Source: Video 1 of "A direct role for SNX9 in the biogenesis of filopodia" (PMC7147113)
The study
The authors look for proteins that take part in filopodia (thin, actin-rich, finger-like cell protrusions), using cell-free Xenopus egg extracts, frog embryo explants and human cultured cells. One protein they examine is SNX9, a phosphoinositide-binding protein already known from endocytosis and actin regulation.

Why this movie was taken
To look at SNX9 in living cells that have a boundary membrane. It shows chordamesoderm cells in an open-face dorsal marginal zone explant from a Xenopus laevis gastrula, a tissue that undergoes convergent extension. Cells express mNeonGreen-SNX9 (green) and the membrane marker GAP-RFP (magenta). Imaging is by TIRF microscopy, which shows only the part of the sample close to the glass. Left panel: merge. Middle and right panels: single channels in grey, unlabelled; by comparison with the merge, middle appears to be SNX9 and right the membrane marker. One frame every 2 s; the printed clock runs 00:00 to 05:00 (min:s). Scale bar 10 µm.

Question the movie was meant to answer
Where is SNX9 in these living cells relative to the plasma membrane and any protrusions, and how does its signal change over time?

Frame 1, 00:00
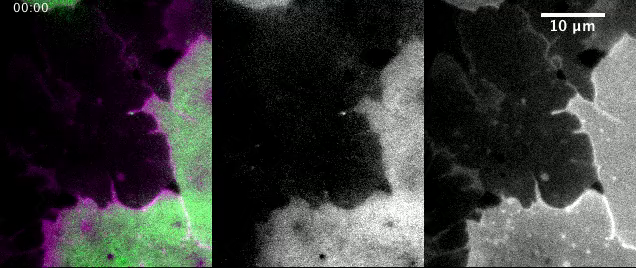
Chordamesoderm cells of the gastrula crawl between one another, and this intercalation narrows and lengthens the tissue. In such cells, actin-driven protrusions provide grip on neighbours and matrix. SNX9 binds phosphoinositides and curved membrane through its PX-BAR region and can trigger actin assembly through N-WASP and Arp2/3 (PMC5674896); its SH3 domain also binds dynamin. It could therefore link a membrane patch to actin assembly for either endocytosis or a protrusion, and the movie asks where and when it gathers.

Expression is mosaic: two strongly expressing cells meet along a GAP-RFP-rich contact and border a neighbour with very little SNX9, whose dim footprint lets their protrusions stand out. Most SNX9 in the expressing cells is diffuse, consistent with a large cytosolic pool, whereas GAP-RFP outlines their margins. These margins bear short, thin projections reaching onto the dim neighbour. One projection carries a compact SNX9 spot close to its tip, less than 1 µm behind the visible membrane end and far above the signal along its shaft; a membrane-rich spike from the other expressing cell has no comparable spot. SNX9 is thus concentrated at a particular site rather than simply following membrane. One frame cannot show whether the marked projection is growing, stalled or retracting, or whether the spot is instead an endocytic structure.

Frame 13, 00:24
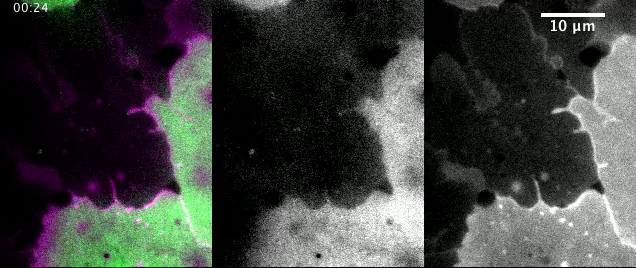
SNX9 comes and goes at the protrusion tip within seconds while the protrusion itself survives. The compact spot spreads into a faint streak by 00:02–00:04 and is at background by 00:10, although GAP-RFP still traces the projection at nearly the same length. Because the membrane signal stays in the TIRF field, the tip lifting off the glass is an unlikely explanation; SNX9 more probably unbound, perhaps as local phosphoinositides or binding partners changed. A small spot returns at 00:16–00:18 as the tip reaches forward by about 0.7 µm, and both are lost again by 00:22. A persistent SNX9 tip cluster is therefore not needed to keep this projection extended, but its brief return coincides with a brief advance, which would fit a short burst of tip actin assembly.

The spike from the other expressing cell also persists without a clear tip spot. Meanwhile, small SNX9 puncta brighten from about 00:16 over the dim cells, away from the strongly expressing margins, so recruitment is not restricted to these projections. The membrane-rich puncta in the lower expressing cell have no obvious SNX9 counterparts, though its bright cytosolic pool could hide weak ones.

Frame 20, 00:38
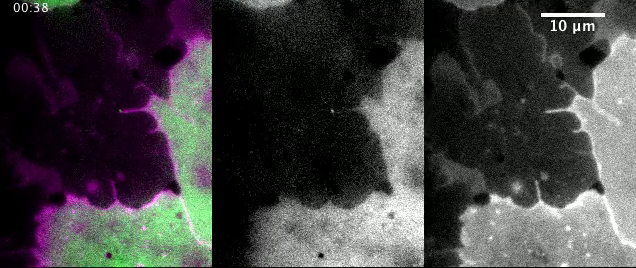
The projection recruits SNX9 to its tip before it starts to grow. A compact spot is back by 00:26 and is bright by 00:30, while the tip has not yet moved; from 00:30 to 00:38 the GAP-RFP-lined end then advances by about 0.9 µm, roughly 7 µm/min, and the spot travels with it, varying in brightness. This pace fits actin polymerization pushing the tip membrane. SNX9 stays sparse along the shaft, so general membrane binding does not explain the spot. A lead of several seconds is the order expected if SNX9 helps link tip phosphoinositides to actin assembly, but one episode cannot show that it drives growth, and an upstream signal could bring in both.

The lower cell's spike stays about the same length without a clear tip spot, again separating maintenance from SNX9 enrichment. Over the dim cells, an SNX9 punctum bright at 00:24 fades to almost nothing by 00:38 with no visible protrusion. It may be an endocytic event, so SNX9 clustering alone probably does not specify a filopodium.

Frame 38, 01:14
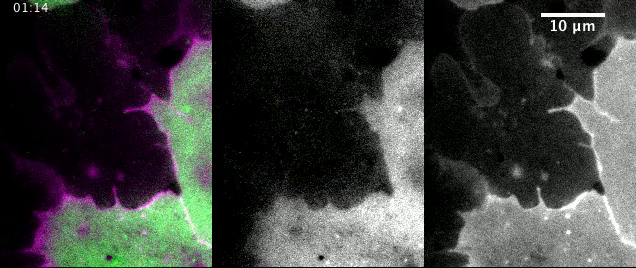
The projection begins to pull back while SNX9 is still at its tip, and regrows before a clear spot returns. At 00:40 the GAP-RFP-lined end is already retreating, but the SNX9 spot remains bright at the former tip position; it fades to near background by 00:46, and the shaft is about 1.4 µm shorter by 00:48. Regrowth is under way by 00:52–00:54, a spot is distinct only from 00:56–00:58, and the projection is near its former length at 01:02 with a spot a little over half as bright as at 00:38. It then shortens and lengthens slightly, keeping a weak, variable spot. Here SNX9 trails both the retreat and the regrowth, opposite to its lead in the previous bout, so it is associated with active tips without a fixed order.

Elsewhere, a dim cell closes the small gap separating it from the lower expressing cell by 01:08, forming a GAP-RFP-rich contact without obvious SNX9 enrichment. Inside the right-hand expressing cell, a bright SNX9 punctum appears by about 01:04 and remains at 01:14, away from the margin and with no matching membrane signal. It is possibly endocytic, suggesting a second SNX9 pool.

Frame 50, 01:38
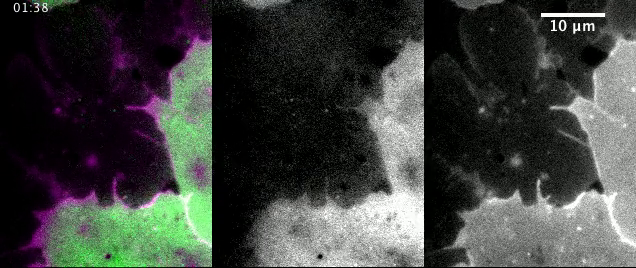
The first projection grows by about 2 µm between 01:14 and 01:30, roughly 7 µm/min, carrying a dim but persistent SNX9 spot at its advancing tip. The spot is present throughout this bout at about half its brightness at 00:38, so a modest tip pool accompanies sustained growth. The projection then collapses by about 2 µm from 01:30 to 01:38, faster than it grew. SNX9 briefly streaks along the outer shaft at 01:34, and a focus stays near the former tip, over 1 µm beyond the visible GAP-RFP, until about 01:40. It may sit on a tip strand too thin to see with GAP-RFP, or on the dim cell beneath; either way, SNX9 at the tip does not prevent withdrawal.

Just below, the same cell's short stub becomes a straight projection about 6 µm long, gaining some 3 µm in 24 s with no SNX9 above background at its tip. Actin assembly is the likely motor, perhaps sustained by other tip proteins or by SNX9 below detection, although some apparent growth could be membrane settling into the TIRF field.

The right-hand cell's internal SNX9 punctum disappears between 01:26 and 01:30, after a little over 20 s. Another over dim tissue is distinct at 01:22 and gone by 01:38. Such brief lifetimes fit endocytosis, where SNX9 is recruited late, around vesicle scission, in cultured mammalian cells (PMC3062526), but do not prove it.

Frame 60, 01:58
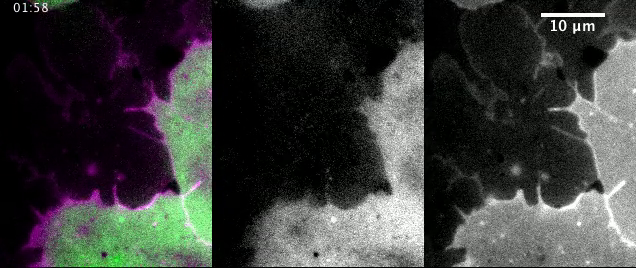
The lower expressing cell's spike puts out a short, thin side process, and SNX9 loads onto that rather than onto the spike's own tip. The spike shortens by about 1 µm by 01:48, while a faint GAP-RFP-lined process curls away from its flank, with weak SNX9 along it at 01:46. An SNX9 spot is distinct there at 01:48, brightens by 01:52 and moves outward by about 1.4 µm in 10 s, then weakens by 01:58 between the spike and a neighbouring membrane-rich body. The spike tilts toward that body but shows no lasting regrowth. SNX9 thus marks a thin, fast-moving process, where curved membrane or new actin could hold it; the body touching it could instead be the site of the spot.

At the junction of the two expressing cells, a GAP-RFP-rich stub grows to roughly 3–4 µm across the right-hand cell without visible SNX9 enrichment; bright cytosol could mask a weak tip signal. The right-hand cell's two leading projections persist, also without clear spots after 01:48.

Behind the spike's base, a large SNX9 cluster, brighter than earlier puncta, appears between 01:54 and 01:58 with no matching membrane signal. It may be an endocytic structure.

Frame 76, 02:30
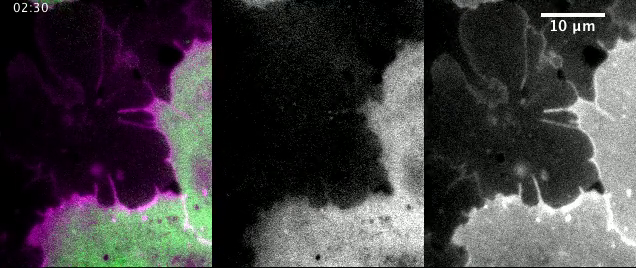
The right-hand cell keeps its two leading projections while the margin between and below them withdraws into scallops, probably because retraction is resisted at a few adhesion points. The upper projection lengthens by about 1.4 µm by 02:12, then slips back by almost 1 µm by 02:30. Faint SNX9 lines its shaft at 02:08 and again at 02:24–02:28, and a weak tip spot is visible at 02:30 without growth, so SNX9 enrichment does not guarantee extension. The lower projection swings until nearly parallel, and a faint SNX9 spot gathers beside its tip from 02:24.

The lower cell extends another projection from its corner next to the junction, reaching about 2 µm between 02:04 and 02:16 with little SNX9 at first. SNX9 then lines it at 02:18–02:20 as it shortens, and a small SNX9 patch outlasts the GAP-RFP shaft at 02:22. Here recruitment accompanies withdrawal, so it could reflect membrane rearranging on a collapsing process as well as actin assembly.

The lower cell's spike lengthens by nearly 2 µm from 02:14 to 02:30 with no clear tip spot, so its growth needs no SNX9 enrichment visible here. The membrane-rich junctional stub and the large SNX9 cluster behind the spike are both gone by 02:04; the cluster lasted about 10 s or less, compatible with, but not diagnostic of, endocytosis.

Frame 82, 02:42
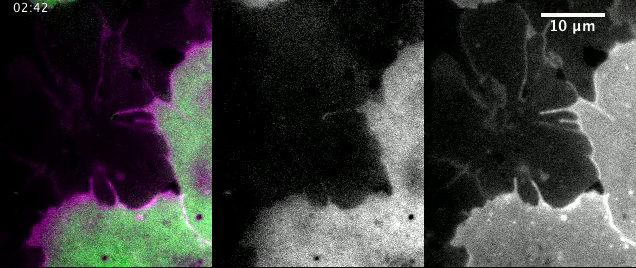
SNX9 loads onto the right-hand cell's upper projection just as it resumes growth. Its SNX9 signal strengthens along the outer shaft from 02:36, and by 02:40–02:42 it forms a near-continuous line that is strongest toward the tip, while the GAP-RFP-lined end advances about 1 µm after 02:36. The SNX9 line runs roughly 1 µm beyond the visible GAP-RFP and bends toward the neighbouring projection's tip, so a thin tip may be too dim to see, although a delay between channels could contribute. Shaft recruitment, unlike a lone tip spot, could mean SNX9 is binding phosphoinositide-rich, curved membrane along a newly assembling actin bundle; it does not show that SNX9 drives assembly.

Just below, a short stub lengthens by about 1 µm without clear SNX9, while the swinging projection, which held a spot beside its tip until about 02:36, fades in GAP-RFP, perhaps lifting from the glass. At the lower cell's junctional corner, the small projection extends again, carries SNX9 along its length and near its tip at 02:36–02:38, and is gone in both channels by 02:40. The lower cell's spike shortens until 02:38 and then partly regrows, as its left neighbour slowly lengthens. A separate SNX9 punctum over distant dim tissue, visible from 02:34, still persists at 02:42.

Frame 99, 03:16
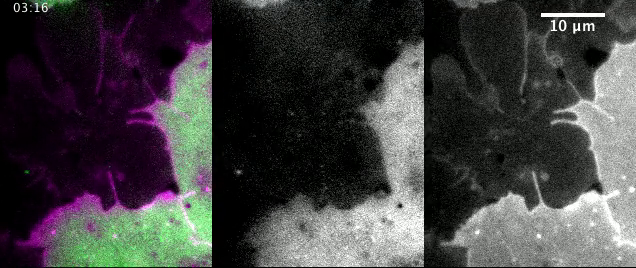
SNX9 on the right-hand cell's upper projection shrinks from a shaft line to a tip focus, and the projection retracts as that focus finally vanishes. The line is broken into patches near the tip by 02:48 and replaced by one compact tip spot at 02:54. This could be SNX9 moving outward, or unbinding from the shaft while it stays at the tip. The GAP-RFP-lined shaft holds its length while the spot fades gradually through 03:08; the spot is lost at 03:10, when the end starts back, and the shaft is about 2 µm shorter by 03:16. The long fade comes before retraction, but disappearance and retreat cannot be separated at 2 s per frame. A tip pool may help maintain actin assembly, but earlier projections persisted without one or withdrew with one, and here a bright spot accompanies a stall rather than growth.

The stub below gains about 1 µm by 03:00 without clear SNX9, which lines it only faintly after 03:10, while the swinging projection disappears. At 03:12 a brief SNX9 streak lights up a thin, barely visible process on a dim cell nearby. The lower cell's spike straightens and extends over 1 µm, with at most a modest tip spot at 03:10; its left neighbour withdraws after 03:00. A junctional stub reappears, without visible SNX9 enrichment. The distant punctum is gone by 03:00, and another, brighter one appears nearby at 03:16.

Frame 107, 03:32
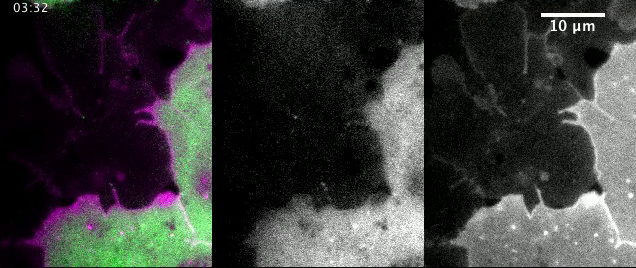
A weakly expressing cell now holds SNX9 at the tip of its own protrusion. A compact spot, faint at 03:16, more than doubles in brightness by 03:22 as the end of the dim GAP-RFP process reaches out by under 1 µm, and it is still there at 03:32 while the tip stays nearly stationary. SNX9 can thus mark a held tip, and some puncta over dim tissue may be tip spots on poorly visible protrusions.

The right-hand cell's two projections shorten by about 1 µm. The lower one gains an SNX9 tip focus at 03:26–03:30, once its retreat has slowed, so recruitment here goes with a stall.

The lower cell's spike shortens by over 2 µm, mostly between 03:18 and 03:22, though a thin, dim strand of GAP-RFP remains beyond its bright shaft. By 03:26–03:30 SNX9 forms two foci, one at the end of the bright shaft and one out on this strand; the outer one falls back to meet the inner by 03:32, and no regrowth is visible. SNX9 may therefore be held on a collapsing strand, rather than preparing renewed actin assembly.

Another dim cell's spike withdraws by about 3 µm without clear SNX9. The junctional stub has almost gone by 03:26. The distant punctum drifts about 2–3 µm in 10 s and is gone by 03:30, quick for a fixed endocytic site.

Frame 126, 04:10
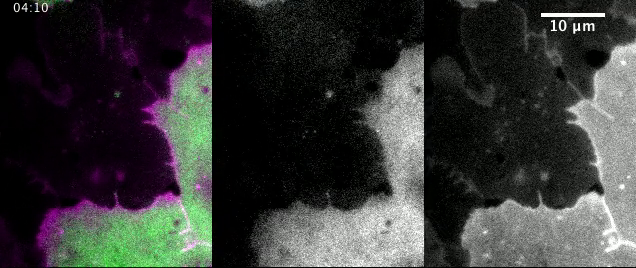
The weakly expressing cell withdraws its protrusion while SNX9 is still at the tip. The spot peaks at 03:44, with faint SNX9 along the shaft, then dims to less than half as the GAP-RFP process shortens by about 1 µm to 03:52. By 03:54 the visible process is gone, yet an SNX9 focus remains where its tip was, until about 03:56. The focus thus outlasts the shaft, and a bright tip pool does not by itself keep a protrusion out; SNX9 may also bind membrane as a thin process collapses.

The lower cell's spike carries a compact SNX9 focus at its tip from about 03:42 through 04:10, its longest enrichment so far, yet the spike does not lengthen and even shortens slightly. Persistent tip SNX9 can therefore accompany a held, non-growing spike. Beside it, the notched margin smooths by 03:58. SNX9 also lines the right-hand cell's lower projection at 03:52 without clear extension; the projection is about 1 µm shorter by 04:10.

A broader SNX9 cluster appears over dim tissue at 03:58, peaks near 04:04 and then fades. It forms on a faint, round GAP-RFP body already there about 10 s earlier, so SNX9 is recruited to an existing membrane structure, possibly endocytic or an internal vesicle. The junction's GAP-RFP-rich membrane branches by 04:04 without obvious SNX9 enrichment.

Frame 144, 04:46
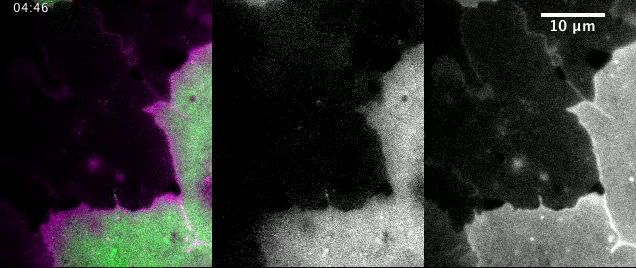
The right-hand cell withdraws the remainder of its lower leading projection, so by 04:22 its notched edge has become a single point at the upper projection, without SNX9 visibly accumulating there. Other protrusions are also lost: comb-like spikes on a dim neighbour fade, and the junction's GAP-RFP-rich branches largely simplify by about 04:40, leaving a round body and a spur near one end. Declining actin assembly or rising contractility could explain this.

The lower cell's left edge draws in by at most about 1 µm and becomes notched as another dim cell spreads toward it, perhaps part of ongoing cell rearrangement.

The lower cell's spike shortens by about half a micrometre in GAP-RFP, although SNX9 stays at its tip and along its shaft until about 04:22. SNX9 weakens for some 15 s, then returns from 04:40 and by 04:46 is concentrated near the end of the bright shaft, with weaker signal reaching almost 1 µm beyond it. Faint GAP-RFP beads lie beyond the bright shaft too, so a fine tip too dim to see clearly has probably persisted or regrown.

The broad SNX9 cluster is gone by 04:22, while the GAP-RFP body it formed on remains. A weaker SNX9 cluster appears nearby from about 04:42. New SNX9 puncta inside the lower cell at 04:46 are possibly endocytic; their lifetimes are unknown.

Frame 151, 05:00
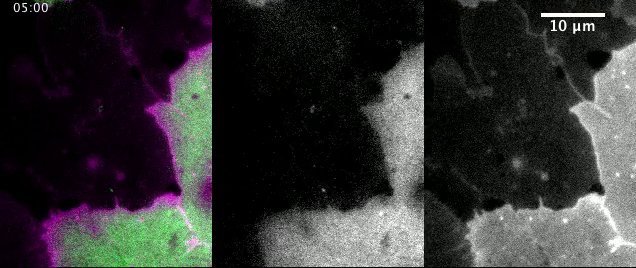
SNX9 condenses from a line along the lower cell's spike to a compact focus beyond its visible tip, as it did on the right-hand cell's upper projection. The line is still present at 04:50; a focus dominates by 04:56, is among the brightest in the movie at 04:58 and is somewhat weaker at 05:00. Over these 10 s the focus moves outward and slightly sideways by about 0.8 µm, while the bright GAP-RFP end stays put, so it finishes roughly 1 µm beyond it. Faint GAP-RFP lies ahead of the bright shaft until about 04:56. SNX9 may therefore ride the tip of a thin, bending extension too dim in GAP-RFP, or a separate site on the dim cell; without a visible membrane advance, growth is likely rather than shown.

Over dim tissue, the weaker SNX9 cluster seen since 04:42 drifts by over 1 µm and persists to the end, and a punctum lies beside a cell margin by 04:56; these are perhaps endocytic sites or faint protrusion tips. Short projections at the lower cell's left corner and the junction's irregular membrane folds show no clear SNX9 enrichment.

Over the whole movie, SNX9 joins tips and shafts transiently and repeatedly. It often accompanies growth, but also stalled and withdrawing processes, so it neither marks every protrusion nor is shown to drive extension.

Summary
Chordamesoderm cells extend and withdraw actin-driven protrusions over their neighbours; in intact tissue, such activity helps cells intercalate. SNX9, which in other systems connects phosphoinositide-rich, curved membrane to N-WASP–Arp2/3 actin assembly (PMC5674896), stays mostly diffuse here and gathers only briefly at small sites. On the right-hand cell's first projection, a tip focus at 00:00 soon fades, flickers back at 00:16–00:18, and returns by 00:26, several seconds before growth from 00:30 to 00:38. A dimmer focus rides the tip during growth at 01:16–01:30 and lingers near the former tip when the projection collapses. SNX9 lines this upper projection during growth at 02:36–02:42, condenses to a tip focus at 02:54, and fades until it vanishes as retraction starts at 03:10. A weakly expressing cell holds a tip focus from 03:16 that outlasts its protrusion, to 03:56. The lower cell's spike grows at 02:14–02:30 without a clear spot, yet carries one from about 03:42 to 04:22 without growing. By 05:00 most long projections have withdrawn, although short ones line the lower cell's left corner.

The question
The movie partly answers the question. SNX9 lies mainly in a diffuse pool, without general enrichment along GAP-RFP-rich margins, and concentrates transiently at some protrusion tips and shafts (00:00, 00:26–00:40, 01:16–01:32, 02:36–03:08, 03:16–03:56, 03:42–04:22, 04:42–05:00). It also forms puncta away from visible protrusions. Enrichment comes and goes within seconds to tens of seconds, sometimes with growth, but also during stalls (02:54–03:08, 03:42–04:10) and withdrawals (00:40, 01:32–01:40, 02:18–02:22, 03:48–03:56); some projections extend without a clear spot (the right-hand cell's second projection at 01:14–01:38, the spike at 02:14–02:30). The movie therefore shows association, not a requirement or cause. Bright cytosol, faint membrane in dim cells and possible delay between channels limit the reading, and neither actin nor endocytic markers are shown.

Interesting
First, SNX9 changes from a shaft line to a tip focus on two projections (02:42–02:54, 04:50–05:00). It could move outward or unbind from the shaft while staying at the tip. The pattern is fairly clear on the first; on the second the focus moves outward about 0.8 µm beyond visible GAP-RFP. The mechanism is a guess. Photoactivating shaft SNX9 would distinguish these.

Second, SNX9 has no fixed order relative to movement. It leads one bout of growth (00:26–00:38), trails another (00:52–00:58), and foci can outlast the membrane of withdrawing processes (01:34–01:40, 02:22, 03:54–03:56). Perhaps SNX9 binds thin, curved membrane whether a process is growing or collapsing. The lingering foci are clear, the explanation is not. Acute SNX9 removal with an actin reporter, measuring protrusion growth and lifetime, would test this.

Third, short-lived SNX9 puncta away from visible protrusions (about 01:04–01:28, 01:56–02:02, 03:58–04:20) suggest a separate, possibly endocytic pool; the last forms on a GAP-RFP body already present. Their transience is clear, their identity is not, and some over dim cells may be unseen tips. Imaging clathrin or dynamin with simultaneous two-channel detection would test this.

